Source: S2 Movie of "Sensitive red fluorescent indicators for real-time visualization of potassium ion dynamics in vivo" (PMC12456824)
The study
The authors build red potassium sensors by inserting a bacterial potassium-binding domain into the red fluorescent protein mApple, and test them in solution, cultured cells, brain slices and mice.

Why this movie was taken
It is part of testing one sensor, RGEPO2, inside living cells. HEK293FT cells (a human cell line) were transfected to express RGEPO2 in the cytoplasm. Red is RGEPO2 fluorescence, the intended readout of potassium. Cells were first kept about 15 min in a buffer without added potassium, with 10 µg/mL gramicidin, which makes the membrane permeable to potassium, and then perfused with potassium-containing buffer. The caption names 200 mM KCl; the matching experiment used a series from 0 to 200 mM, and it is unclear whether the movie shows the whole series. Times of buffer changes are not marked. Single panel, inverted wide-field microscope, 20–25 °C. The printed clock runs from 0 to 4149 s (about 69 min), with distinct images about 9 s apart (inferred). Scale bar 20 µm (printed as "uM").

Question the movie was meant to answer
Does the red fluorescence of cells carrying RGEPO2 change when the potassium around them is changed, and if so how and when?

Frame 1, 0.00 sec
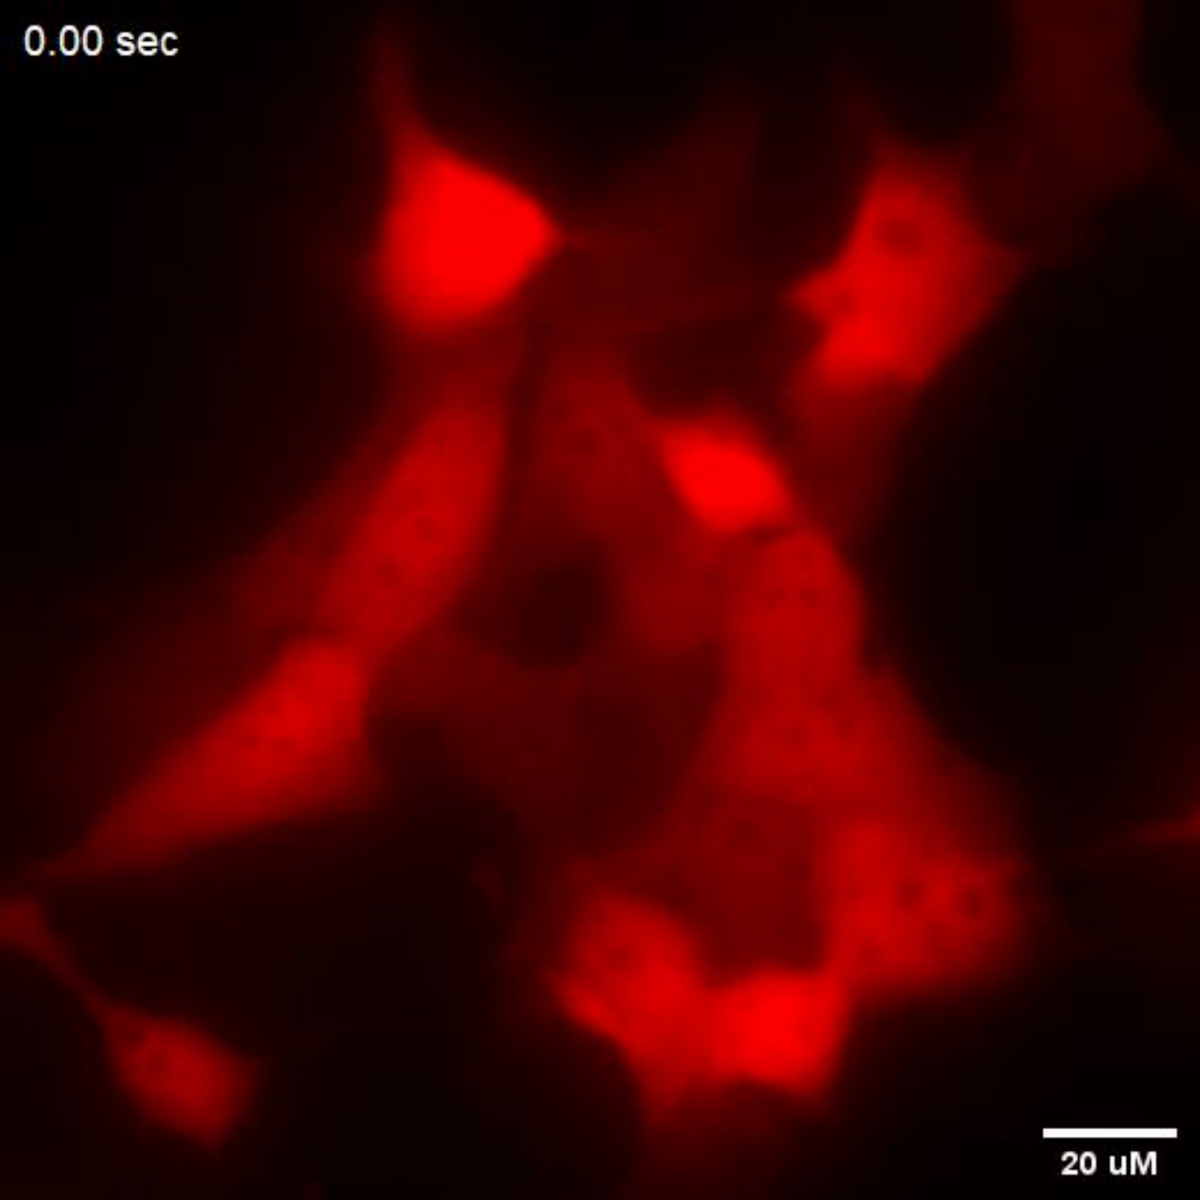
These HEK293FT cells carry RGEPO2, the red fluorescent protein mApple with a bacterial potassium-binding domain inserted into it, and potassium binding makes this sensor brighter [PMC12551949]. A human cell normally holds roughly 140 mM potassium inside, because the Na⁺/K⁺-ATPase pumps it in and the membrane limits its leak. Gramicidin short-circuits that barrier by forming small channels that pass potassium, and also sodium and protons. The experiment can therefore push cytoplasmic potassium toward the level in the bath and ask whether the sensor follows.

At the start the cells have probably lost much of their potassium, after about 15 min with gramicidin in potassium-free buffer, though one image cannot show this. The sensor fills the cell bodies and thin processes diffusely, without obvious clumps. It seems to enter nuclei too, since several cells show small dark spots that are probably nucleoli excluding it. The cells remain spread, with tapered ends and contacts to neighbours, so gramicidin has not grossly disrupted them.

The cells differ widely in brightness, most likely through unequal expression after transfection and differences in cell thickness, so each must be compared with its own baseline. The brightest two look near display saturation and could hide a further rise.

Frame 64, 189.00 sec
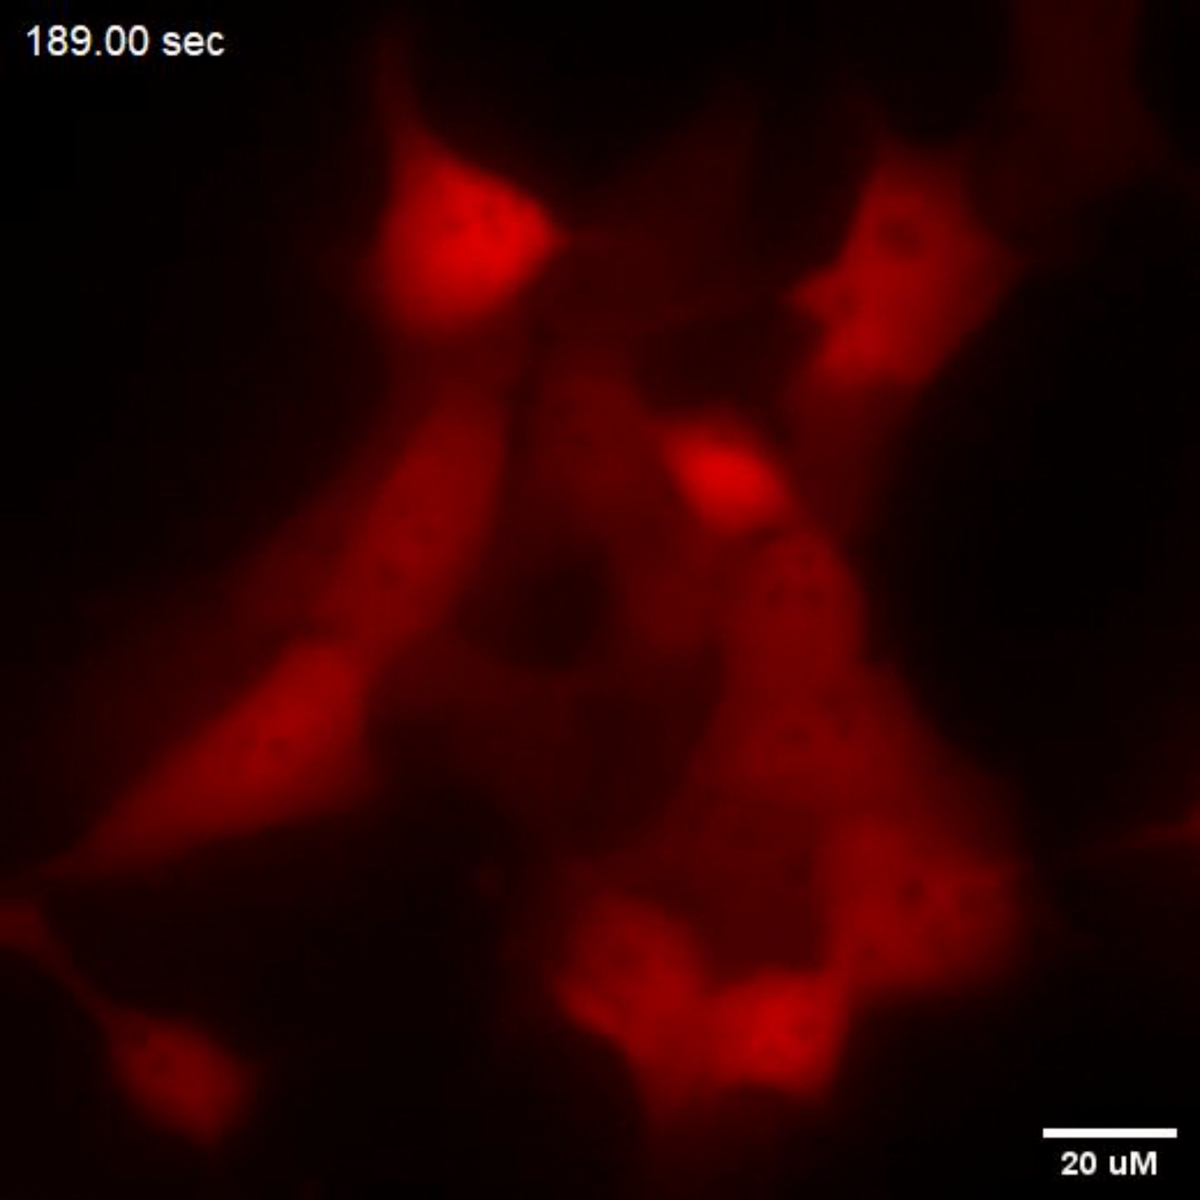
The cells are steadily losing RGEPO2 fluorescence, with no potassium-driven rise yet. All dim together along one smooth, gradually slowing curve. By 189 s unclipped cells have lost a similar share, about 25–32% of their starting signal: roughly 30% in the crowded group and only slightly less in the spindle-shaped cell. A loss so even across bright and dim cells points to one cause acting on all of them.

If gramicidin is still draining the last cytoplasmic potassium into a potassium-free bath, sensor unbinding would do this. Photobleaching would also give a field-wide decline that slows with time, and acidification by protons entering through gramicidin could dim an mApple-based sensor. These frames cannot separate the three; recovery when potassium is added would argue against bleaching alone.

Outlines, contacts and nucleoli stay in place, so gross swelling, rupture or focus drift is unlikely to explain the loss. The brightest cell now reveals dark nucleolar spots, supporting the earlier suspicion that it was saturated, so its early drop was probably partly hidden.

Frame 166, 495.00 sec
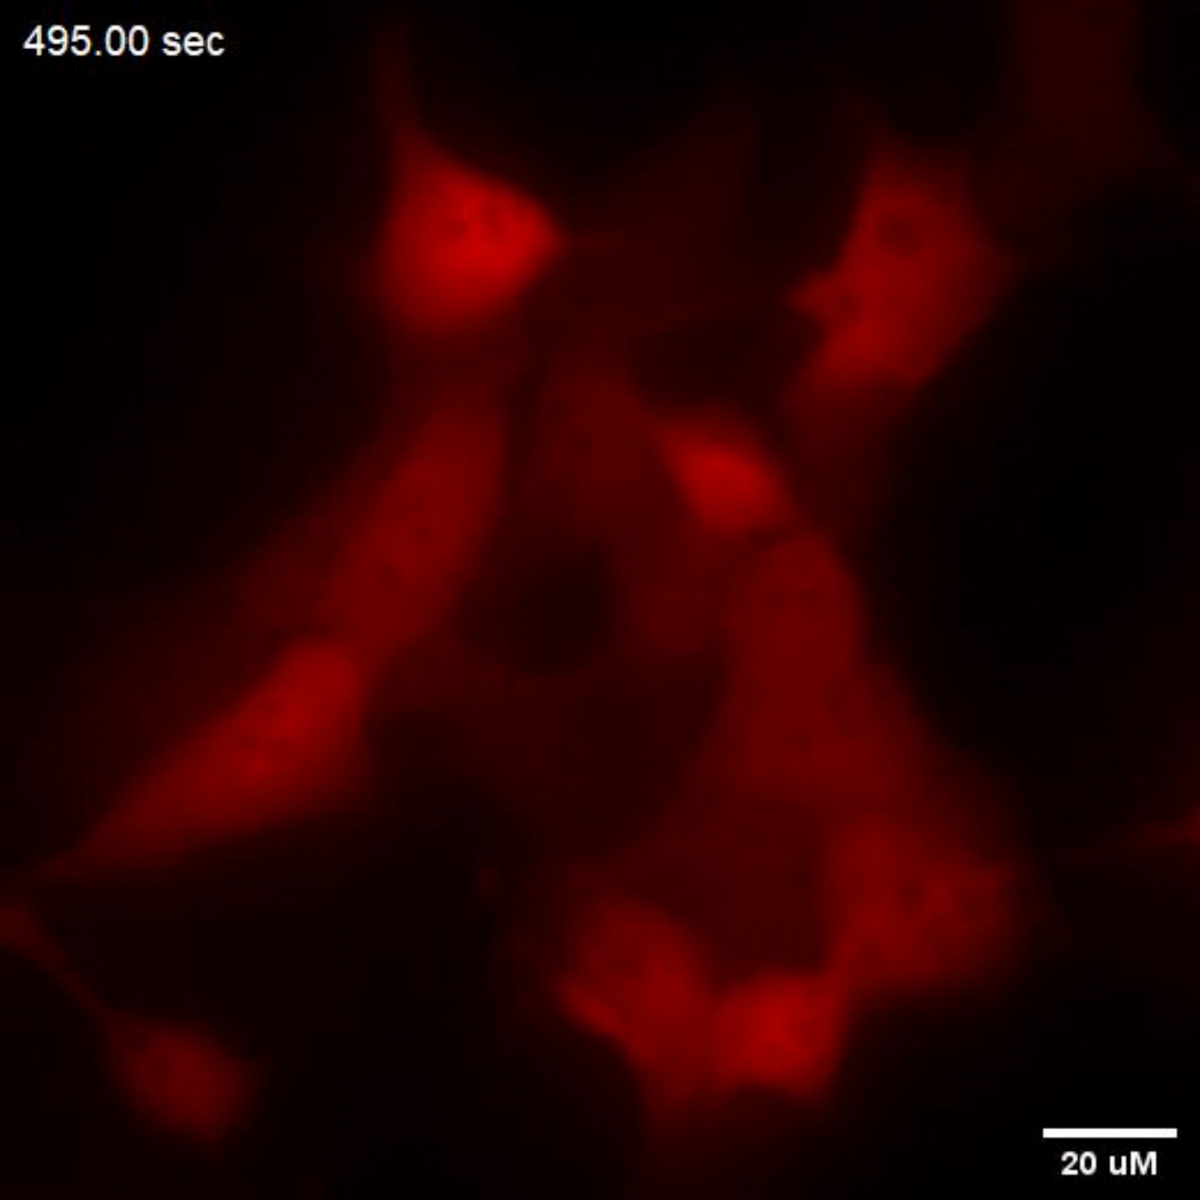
The cells' RGEPO2 signal is approaching a low plateau, still with no convincing potassium-driven rise. The brightest cell and the small compact cell beside the crowded column dim gradually until roughly 400 s, by about 10–20% after 189 s, then change little; most already dim neighbours lose 10% or less.

The simplest reading is that gramicidin has let cytoplasmic potassium run down close to the bath level, leaving most of the sensor unbound. Photobleaching with constant exposure would normally continue, so the flattening hints that it is not the only cause, but a slow bleaching tail would be hard to see here. A small potassium addition offsetting continued loss is also possible, since the buffer changes are unmarked.

The cells keep their outlines and contacts, and the sensor stays inside them, so the membranes are probably not leaking protein. Nucleoli stand out from the surrounding sensor about as strongly as at 189 s, so neither thickening of the cells nor focus drift is likely to explain the dimming.

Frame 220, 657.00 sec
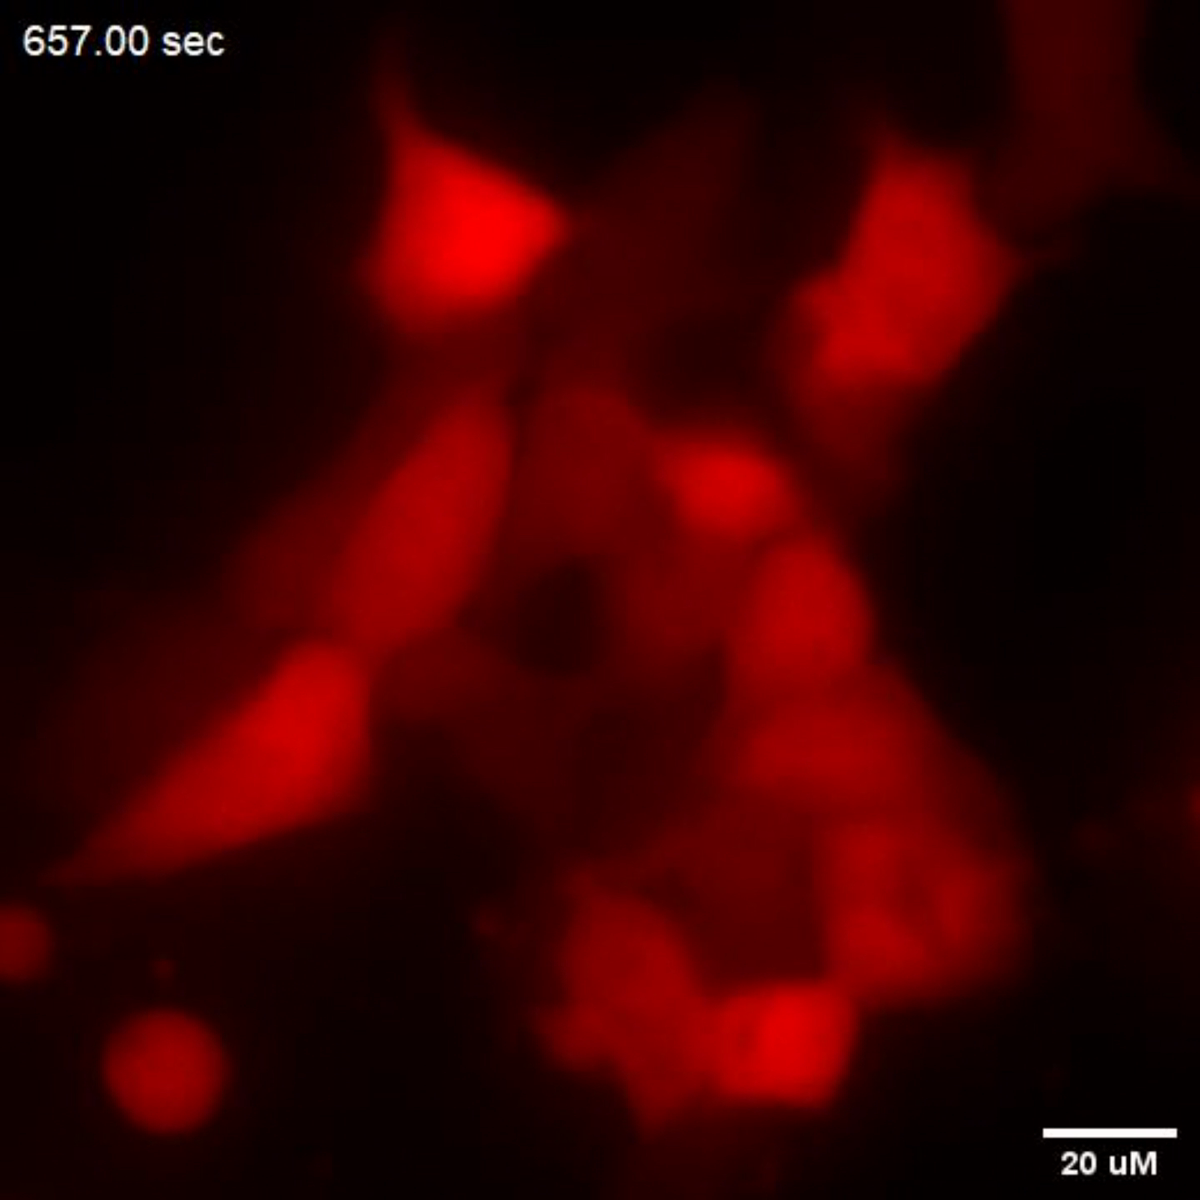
The cells have now responded: RGEPO2 brightens in nearly every cell between 495 and about 531 s, by roughly half in dim cells, then sags by about 7% to 585 s. This is what potassium-containing buffer should do, with potassium entering through gramicidin and binding the sensor, though the switch is unmarked. The jump precedes any obvious shape change, so cell thickening cannot explain it. Recovery also rules out bleaching as the sole cause of the earlier fade, but a rise in cytoplasmic pH could contribute.

A slower second response follows. From about 600 s the signal climbs again in most cells, just above its first peak in many by 657 s, and shape changes with it. The isolated cell at the edge of the group rounds up, its tapered process thins and disappears by about 620 s, and it becomes a sphere, leaving a separate rounded body where the process ended. Neighbours grow plumper and their nucleoli blur, probably as they thicken, though defocus may add to this. The second climb could therefore be more potassium, thicker cells or both. Swelling is likely: with cations freely permeant, depolarization lets chloride enter, and water follows. The retained sensor argues against widespread rupture.

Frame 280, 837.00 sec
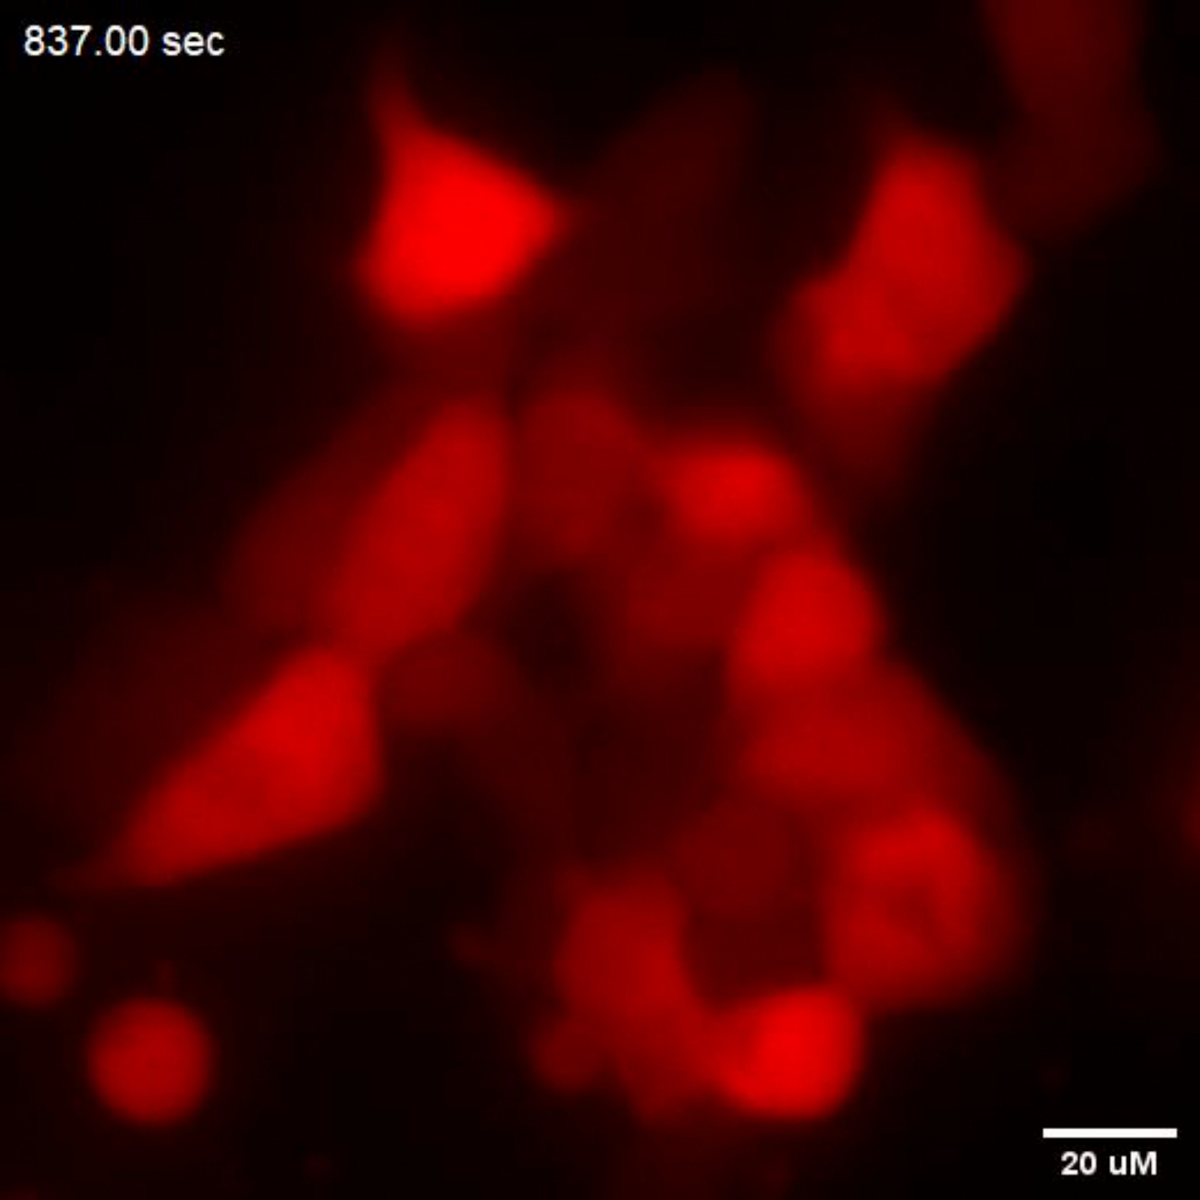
The cells keep brightening slowly, with no separate new step: the climb that began near 600 s continues through 747 s, adding about 7% in dim cells since 657 s, and reaches a shallow peak near 800 s. It then drops by about 5% across the field within 20 s and stays level to 837 s. More potassium entering through gramicidin could feed so gradual a rise, but it coincides with rounding, and a thicker cell puts more sensor in the light path, so potassium cannot be credited with all of it. The final bump is small, brief and nearly uniform, so uneven illumination explains it as well as any change in potassium.

The shape response continues more gradually. The spindle-shaped cell broadens and shortens its tapered end, dim cells in the group round up, and a neighbour of the compact cell carries a rounder, bleb-like bulge. This supports continued swelling, probably with weakened adhesion or cortex. The already spherical cell barely enlarges, and the cells still retain sensor, so widespread lysis has not occurred.

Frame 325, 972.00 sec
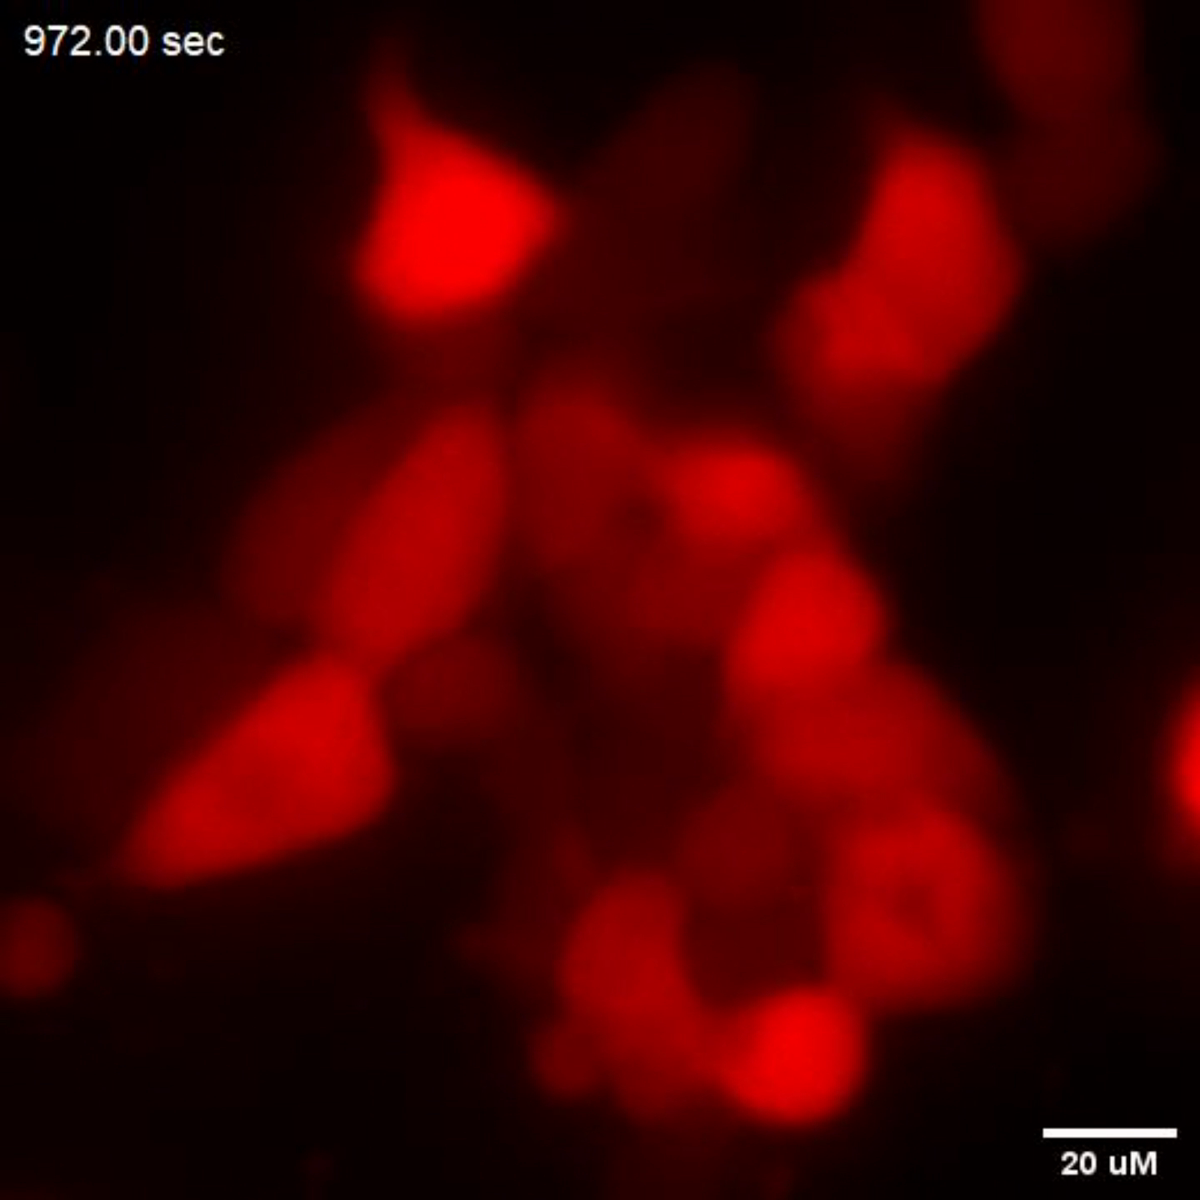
The isolated spherical cell has very probably burst, the first apparent sign of lysis. It enlarges slightly beforehand, from about 17 to 18 µm across between 730 and 873 s, while holding its RGEPO2 signal. It then fades without moving or spreading: already dimmer at 882 s, a faint disc of the same size by 900 s, and gone by about 918–927 s. Bleaching or potassium loss would not erase one cell so abruptly. Membrane rupture would release the soluble sensor into the perfusate over tens of seconds, a likely end to the swelling I suspected. Lifting out of focus is less likely, because the disc stays in place and does not blur outward, and the smaller rounded body nearby stays put.

The other cells hold RGEPO2 roughly level, with no clear shared step, so cytoplasmic potassium is probably near a steady state with the bath. Their rounding continues slowly: the spindle-shaped cell draws in its thin tail and broadens, and the compact cell grows rounder. A bright cell also bulges or drifts into view beyond the open gap; its growing signal cannot be read as a potassium rise.

